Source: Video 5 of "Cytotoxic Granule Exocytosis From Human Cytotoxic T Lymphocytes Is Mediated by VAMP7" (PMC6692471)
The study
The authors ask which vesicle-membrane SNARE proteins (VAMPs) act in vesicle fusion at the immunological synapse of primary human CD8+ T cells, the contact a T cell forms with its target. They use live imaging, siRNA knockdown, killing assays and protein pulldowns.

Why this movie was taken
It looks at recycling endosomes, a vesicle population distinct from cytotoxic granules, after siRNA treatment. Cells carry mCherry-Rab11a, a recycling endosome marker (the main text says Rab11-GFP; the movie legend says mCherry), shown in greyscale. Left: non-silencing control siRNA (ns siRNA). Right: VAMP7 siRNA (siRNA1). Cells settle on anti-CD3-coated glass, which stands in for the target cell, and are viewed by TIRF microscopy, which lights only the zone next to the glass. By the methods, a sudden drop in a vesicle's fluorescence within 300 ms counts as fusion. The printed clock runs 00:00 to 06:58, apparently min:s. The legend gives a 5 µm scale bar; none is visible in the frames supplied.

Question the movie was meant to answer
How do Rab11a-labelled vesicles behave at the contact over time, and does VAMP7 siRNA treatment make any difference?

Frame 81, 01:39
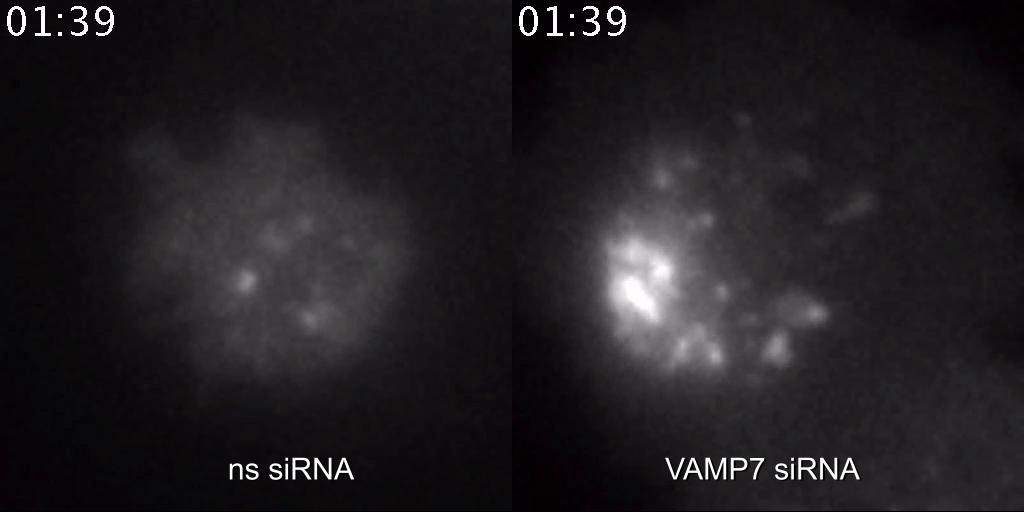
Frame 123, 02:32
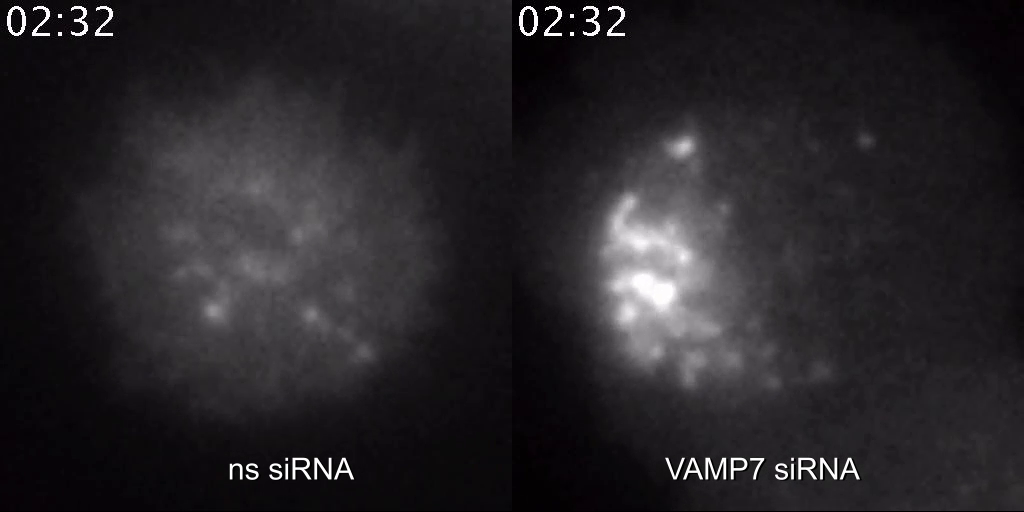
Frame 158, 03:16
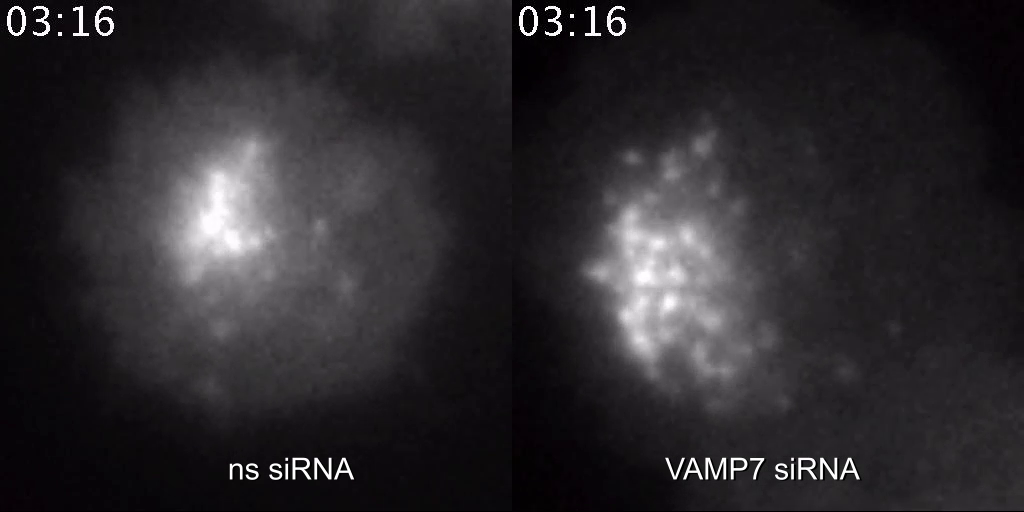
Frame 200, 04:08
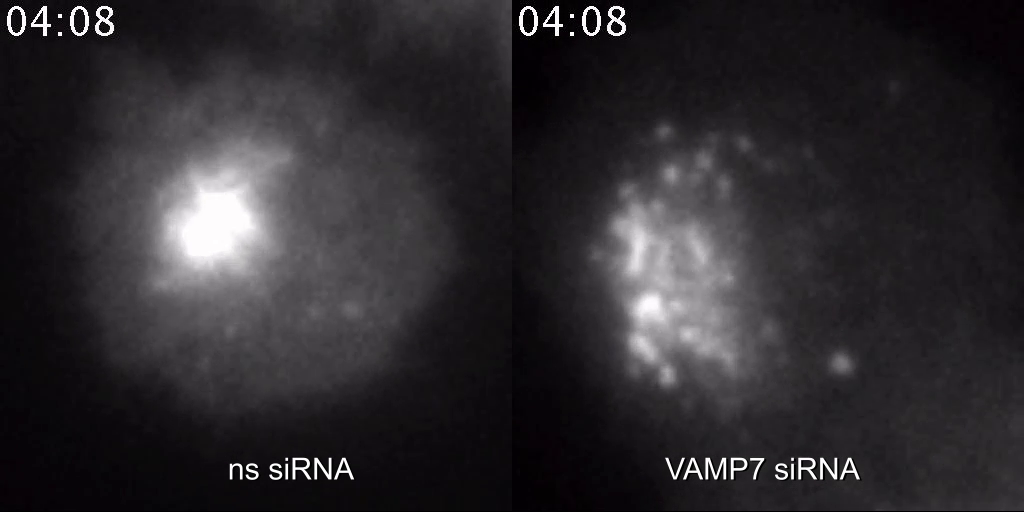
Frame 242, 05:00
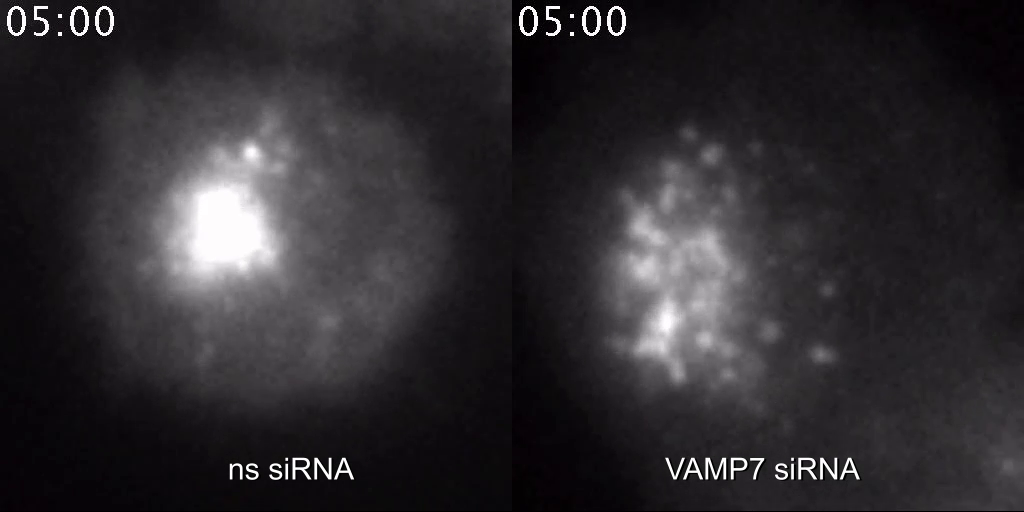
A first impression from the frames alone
One peripheral site in the control is reoccupied by Rab11a endosomes for about four minutes. Seen: with the close-up window held fixed, a punctum, or a pair or row member, lies at or very near the same place in many sampled frames. These are 01:39–02:32 (including the inner bead of the outward row), 03:34–03:58, faintly 04:45–05:00, and 05:22–05:53. The clearest fusion-like loss (05:58) happens there. Most of the rest of the footprint outside the core stays empty at these times. The notes treated these as unrelated puncta. Inference: the contact may have a lasting docking or exocytic hot spot, set by a microtubule end, a gap in cortical actin, or a plasma-membrane SNARE or exocyst cluster. Established: exocytic hot spots near microtubule ends are known in other cell types. Caveat: this is one cell, and the repeated positions were judged by eye.

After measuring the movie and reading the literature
Endosomes revisit one contact patch in one cell
In the one control killer T cell shown, recycling endosomes occupied the same small patch of the contact in five separate spells over about four and a half minutes, and 5 of the 14 abrupt endosome losses I found happened there, though only one of those losses looked like fusion.

What could not be tested comes first. Nothing in this movie marks microtubules, actin, SNAREs or exocyst, so the cause of any hot spot is open. The file keeps 337 of 3942 frames, so the paper's 300 ms fusion rule cannot be applied. Positions were not drift-corrected and retested, and overlapping tracks were not merged.

Recycling endosomes carry receptors and fusion machinery to the contact a killer T cell makes with its target. The paper counts their fusions; the question here is whether one place is used again. In the single control cell, one patch below and to the right of the bright endosome mass is occupied in five runs between 01:36 and about 06:05, with gaps of roughly 16-39 s. It is the most occupied place outside the core: 45% of frames, median elsewhere zero. Five of 14 abrupt losses fall within 25 px of it; three are within 4 px of each other over 2 min 46 s, the other two 14-33 px off. It is a patch, not a point.

Random placement, searching all locations, rarely matches five losses within 20 px: p 0.0005 uniform, 0.001-0.0055 following the cell's own traffic. Other tests are weaker. Widening to 25 px gives up to 0.035. Docks give 0.004 when matched for edge and core distance, but 0.06-0.09 at the finest traffic match; bright docks range 0.01-0.34, and those after frame 140 0.08-0.50. A neighbouring patch is occupied 40% of the time against 64% here. A busy sector is therefore a serious rival, and I put the patch at about 0.5.

One occupant was followed in from elsewhere, with its last step joined by eye. Of four site losses measured for spread, one (05:57-05:58) shows a ring with the sum held for a frame, as fusion would; three do not, and could be undocking or withdrawal. Exocytosis here is thus supported once, not as a habit of the site.

It does not repeat: bright VAMP8 spots in Video 3 show no clustering, and the knockdown cell has only a core-margin cluster of borderline strength.

The source text and the Figure S4 legend give counts only; the S4 image could not be opened. Figures 4 and 5 show no site map. Exocytic hot spots are known in HeLa cells beside focal adhesions and in PC12 cells at low-actin sites. What remains new is one T cell example. Mapping fusions in the original 10 Hz recordings of the 44 control cells would settle it.

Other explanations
(a) Busy sector: traffic runs through the lower-right sector and dwells pile up there. For: neighbour at (370,277) 40% occupied; docks p 0.06-0.09 and bright docks up to 0.34 under density matching. Against: losses p 0.0055-0.035 even at 30 px, a density that includes the site's own dwells and is therefore conservative. Probability 0.3.
(b) The same endosome leaving and re-entering the evanescent field. For: no depth information; losses at 193 and 242 without spread. Against: 1 occupant was followed in from elsewhere. Probability 0.12.
(c) Chance, with the site picked by eye and the loss rule set afterwards. For: small numbers. Against: the scan statistic searches all places. Probability 0.08.
(d) Drift, splice, focus, bleaching or core saturation making the pattern: checks speak against; the core was masked. Drift of 6 px shifts early positions but is small beside the 25 px window (inference; not retested).

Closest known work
Nearest, opened: PMC6605799. Exocytosis in HeLa cells is not random but in hotspots near focal adhesions, fed by microtubules and RAB6. Same: repeated use of preferred membrane regions. Differs: post-Golgi cargo whose carriers lack RAB11, another cell type, many events.
PMC3237607 (opened): PC12 cells, exocytic sites lie where cortical actin is low and lose specificity when actin is disrupted. Same idea; different vesicle and cell.
PMC4571095 (opened): recycling vesicle fusion in HeLa by TIRF, about 16 events per cell per minute; counts, no site reuse in passages read.
PMC4546685 (opened): lytic granules in human CTL, mean dwell before fusion 28.5 s, similar to the 20-40 s dwells here; no site reuse in passages read.
PMC5241346 and PMC5913236, opened: recycling endosomes in T cells; no site reuse in passages read.
PMC5835143 (abstract opening only): NK granules released at hypodense actin.
The 2015 VAMP8 recycling endosome paper (source's ref. 10), the likeliest place for a prior report, was not found by search and not read.
Left as new: only the place, Rab11a endosomes at a CTL contact, in one cell.

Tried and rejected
First core mask removed bright peripheral spots and hid the site; replaced by a size-limited mask, which recovered the dwells visible by eye. First drift script failed, rerun in a check. The endosome at frames 93-96 was not counted as a loss at the site because it was seen again at (301,324). Bright docks alone, and docks after frame 140 alone, were tried as stricter tests and are mostly not significant under density matching. Search for reuse in the VAMP8 movie: not found. My earlier statements of 14-23 s gaps and five well-separated dwells were wrong and are corrected here. No physical size is given because no scale bar is present.

